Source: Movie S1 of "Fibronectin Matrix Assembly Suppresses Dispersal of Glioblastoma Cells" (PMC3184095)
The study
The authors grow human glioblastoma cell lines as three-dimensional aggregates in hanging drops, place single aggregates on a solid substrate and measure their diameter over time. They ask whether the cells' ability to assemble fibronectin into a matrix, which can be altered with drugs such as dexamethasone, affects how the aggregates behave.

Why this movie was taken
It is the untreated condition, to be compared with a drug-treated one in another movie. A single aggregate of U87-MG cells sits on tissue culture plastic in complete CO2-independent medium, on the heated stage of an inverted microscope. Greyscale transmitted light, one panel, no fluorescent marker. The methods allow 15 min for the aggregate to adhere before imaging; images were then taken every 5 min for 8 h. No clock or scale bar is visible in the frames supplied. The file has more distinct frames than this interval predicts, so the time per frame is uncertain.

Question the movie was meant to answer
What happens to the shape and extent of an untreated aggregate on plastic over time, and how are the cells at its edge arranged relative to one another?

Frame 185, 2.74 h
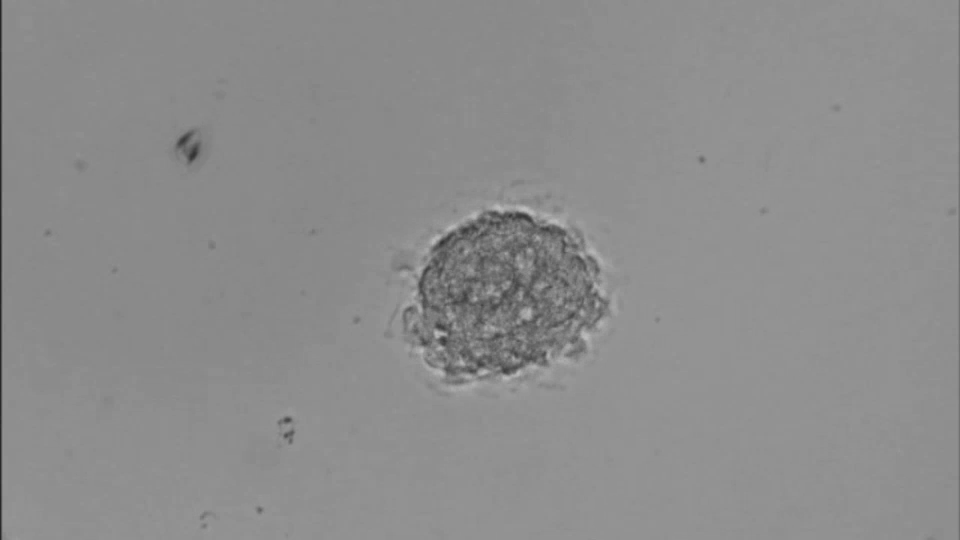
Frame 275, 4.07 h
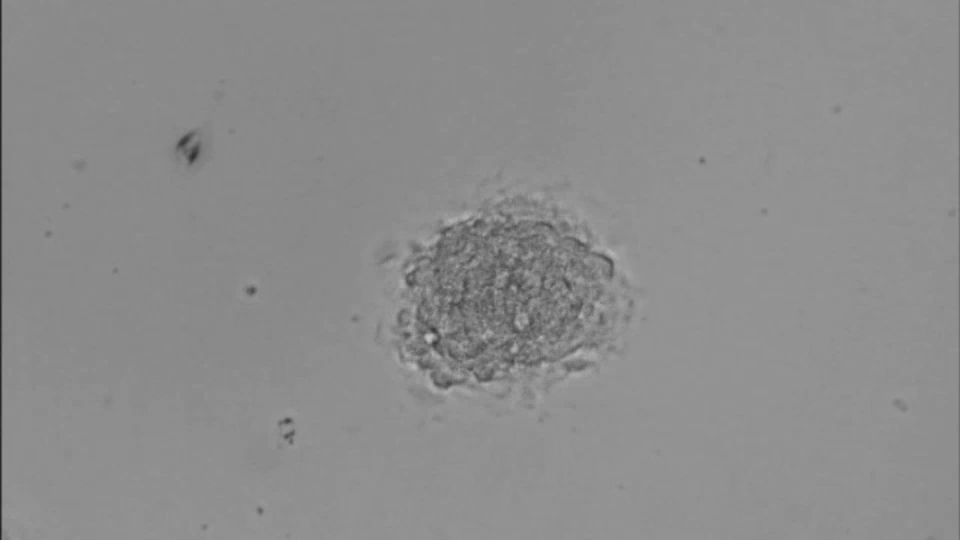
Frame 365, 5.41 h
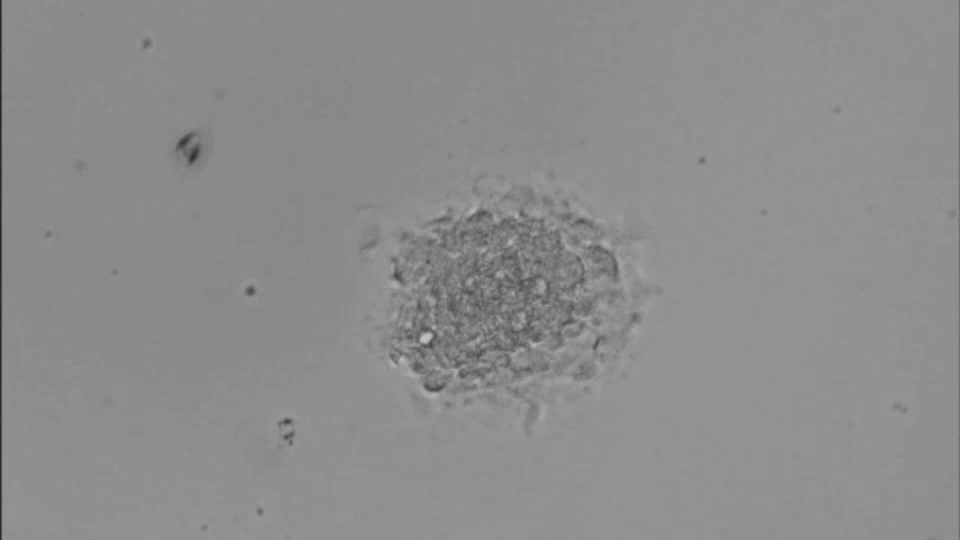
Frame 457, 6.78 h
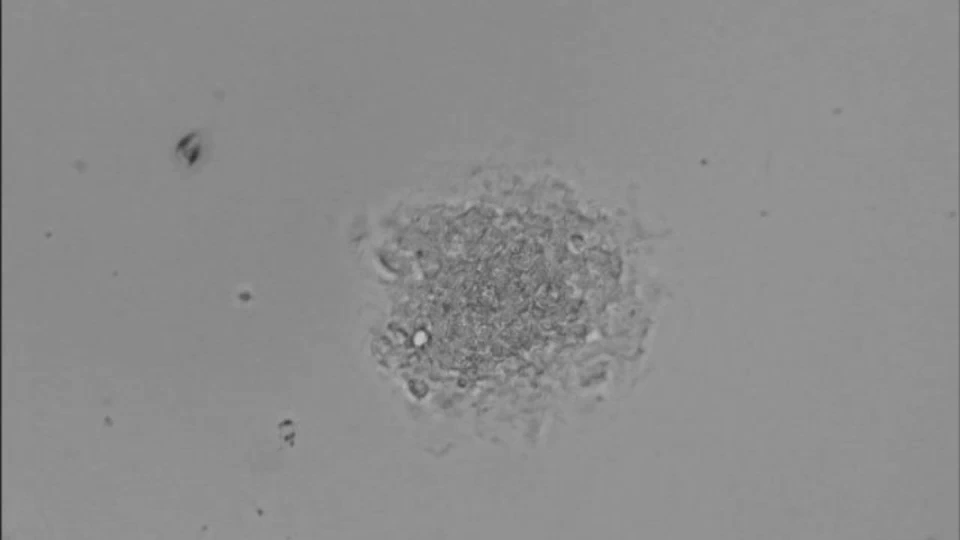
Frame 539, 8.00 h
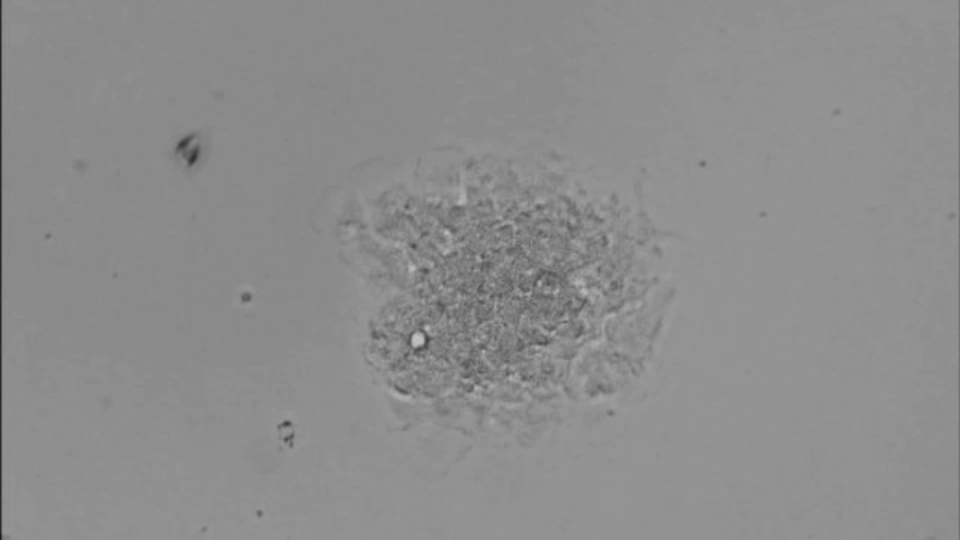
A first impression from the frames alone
Spherical swelling appears to recur at one rim site. The notes describe one swelling at about 4.7 h (a smooth sphere at 4.79 h, ruffled and granular by 5.03 h) and offer mitotic rounding or a giant bleb. Later frames show more at nearly the same place: a cluster of rounded, vesicle-like outlines from about 6.17 to 6.62 h, then another large, smooth-edged sphere at 7.76 h that is indistinct by 8.00 h. If this is one cell, two swellings about 3 h apart argue against mitosis, since a cell does not divide twice in that time, and no daughters were resolved. Inference: a cell with weak cortex-membrane attachment or volume control may inflate and deflate repeatedly, by giant blebbing, osmotic swelling or drawn-out death. Blebs usually retract within minutes, so the first swelling, lasting roughly 10-15 min, would be long for one. Two different cells rounding in turn is the main alternative.

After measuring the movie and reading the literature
One tumour-edge site keeps bulging for hours
At one spot on the edge of a clump of brain-tumour cells the outline keeps changing about twice as much as the rest of that edge for over four hours, with one clear rounding into a ball that then looks briefly split, but whether this is cell division, blebbing or death cannot be told, and a figure in the paper labels this clump as drug-treated.

What cannot be settled comes first. The movie has no DNA, membrane or viability marker, and no clear division was found in either movie to calibrate against. Cell identity between the swellings, division, death and volume are therefore untested.

The site is one spot on the lower left rim, beside a bright refractile body. The file reduces to about 97 images at 5-min spacing. The first swelling is there. From 4.25 h a rim cell is lobed and granular, and over about half an hour it becomes a disc 15-16 px in radius, smoothest at 4.76-4.85 h. In the next image a dark bar crosses it with a lobe on each side; then it is ragged. That resembles a division, perhaps failed, but the bar lasts one image and a similar circle still fits afterwards. The disc is also larger than a rounded cell in Movie S2 (12 px), so swelling or overlap stays possible. As a circle it is only modestly unusual: 3 of 7 originals beat the best control site.

The second swelling is a U-shaped lobe, not a sphere, and its circle fits never exceed the controls. So 1 of the 2 claimed spheres is confirmed.

Between them the site does not rest. Against rim windows moving outward with it, its image-to-image change is first of 22 in 7 of 7 periods from 3.5 h, and about twice the median. Three results narrow this. Corrected for local contrast it is first in only 3 of 7 and second in 4. Across the whole aggregate it is first in 4 of 7, later passed by an interior spot. The site was picked because it looked active. In S2, change of this size is common.

The reading I favour is one long spell of blebbing or shape change, by one cell or neighbours in turn, with a single clear rounding. The reader's argument that two swellings exclude mitosis does not hold, because the second may be another cell or only a lobe; nor is repeated inflation by one cell excluded.

No passage or figure I opened in the paper shows the event. Fig 6B, however, labels this same aggregate as dexamethasone-treated and the S2 aggregate as untreated, and the movies behave accordingly. The files or legends appear swapped, so this is probably not the untreated control.

Blebbing at mitotic exit, and large blebs without division or death, are known. The nearest, PMC4444126, imaged chromosomes; here only the setting is new, in one site of one aggregate.

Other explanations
1) One cell repeatedly inflating and deflating (the reader's reading). For: same site; disc larger than an S2 rounded cell. Against: only 1 of 2 swellings is a sphere; no quiet interval separates them; the later lobe is about 10 px further from the refractile body. About 0.12. Identity untested.
2) Different cells rounding or lobing in turn at a spreading rim. For: offset shift, several outlines at 6.1-6.6 h, identity lost after 5 h. Against: no other rim window matches the activity. About 0.4; overlaps with the best explanation.
3) Drawn-out death with dynamic blebbing. For: hours of blebbing beside a bright refractile body. Against: no shrunken remnant by 8 h; viability untested. About 0.25.
4) Osmotic swelling of one cell. Radius steady at 15-16 px over about 30 min; no test of volume. About 0.05.
5) Image artefact. Blends were avoided by using held frames, and moving rim controls do not show the signal; higher local contrast explains part of it (raw 7 of 7 first becomes 3 of 7 after normalising). As sole cause, about 0.05; as a contributor to which arcs look smooth, likely.

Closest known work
Nearest opened: PMC4444126 (passages). HeLa cells under tumour-treating fields bleb vigorously at metaphase exit, and some furrows regress into one binucleate cell; sham-treated mitotic cells also bleb, less often and with faster resolution. Same: rounding, furrow-like split, blebbing. Differs: electric fields, and chromosomes were imaged.
PMC3206950 (opened, passages): large cytoplasmic blebs in weakly attached interphase COLO 320DM cells after fresh serum, without apoptosis. Same: large blebs need not mean division or death.
PMC3179504 (opened, passage): U373MG blebs after substance P are under 5 um and last under 3 min; HEK293-NK1R blebs reach 25 um and last over 10 min.
PMC9337749 (opened, passages): review; some cells keep one large bleb that does not retract.
PMC4540426 (opened, keywords incl. 'bleb', no match).
PMC4632591: abstract only.
Left as new: only the setting, one rim site in a U87 aggregate with change lasting over four hours. The cause is untested, so no new phenomenon is claimed.

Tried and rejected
Full-circle ring detector: background 0.7-0.8 at small radii, not discriminating. Outward-arc detector: controls up to 0.94. Aggregate diameter by gradient threshold: gave shrinking diameters, discarded, so spreading rate was not measured. First null for circle fits crashed, replaced in a check, with controls sampled every third original. First activity window overlapped the refractile body, repeated without it. Fixed, overlapping rim controls were replaced by outward-moving ones and a whole-aggregate grid; this narrowed the claim to the rim. Search for a clear division in S2 as a positive control: none found, so unresolved daughters are not evidence against division. Internal texture as a cell-versus-bleb test: classes overlap.

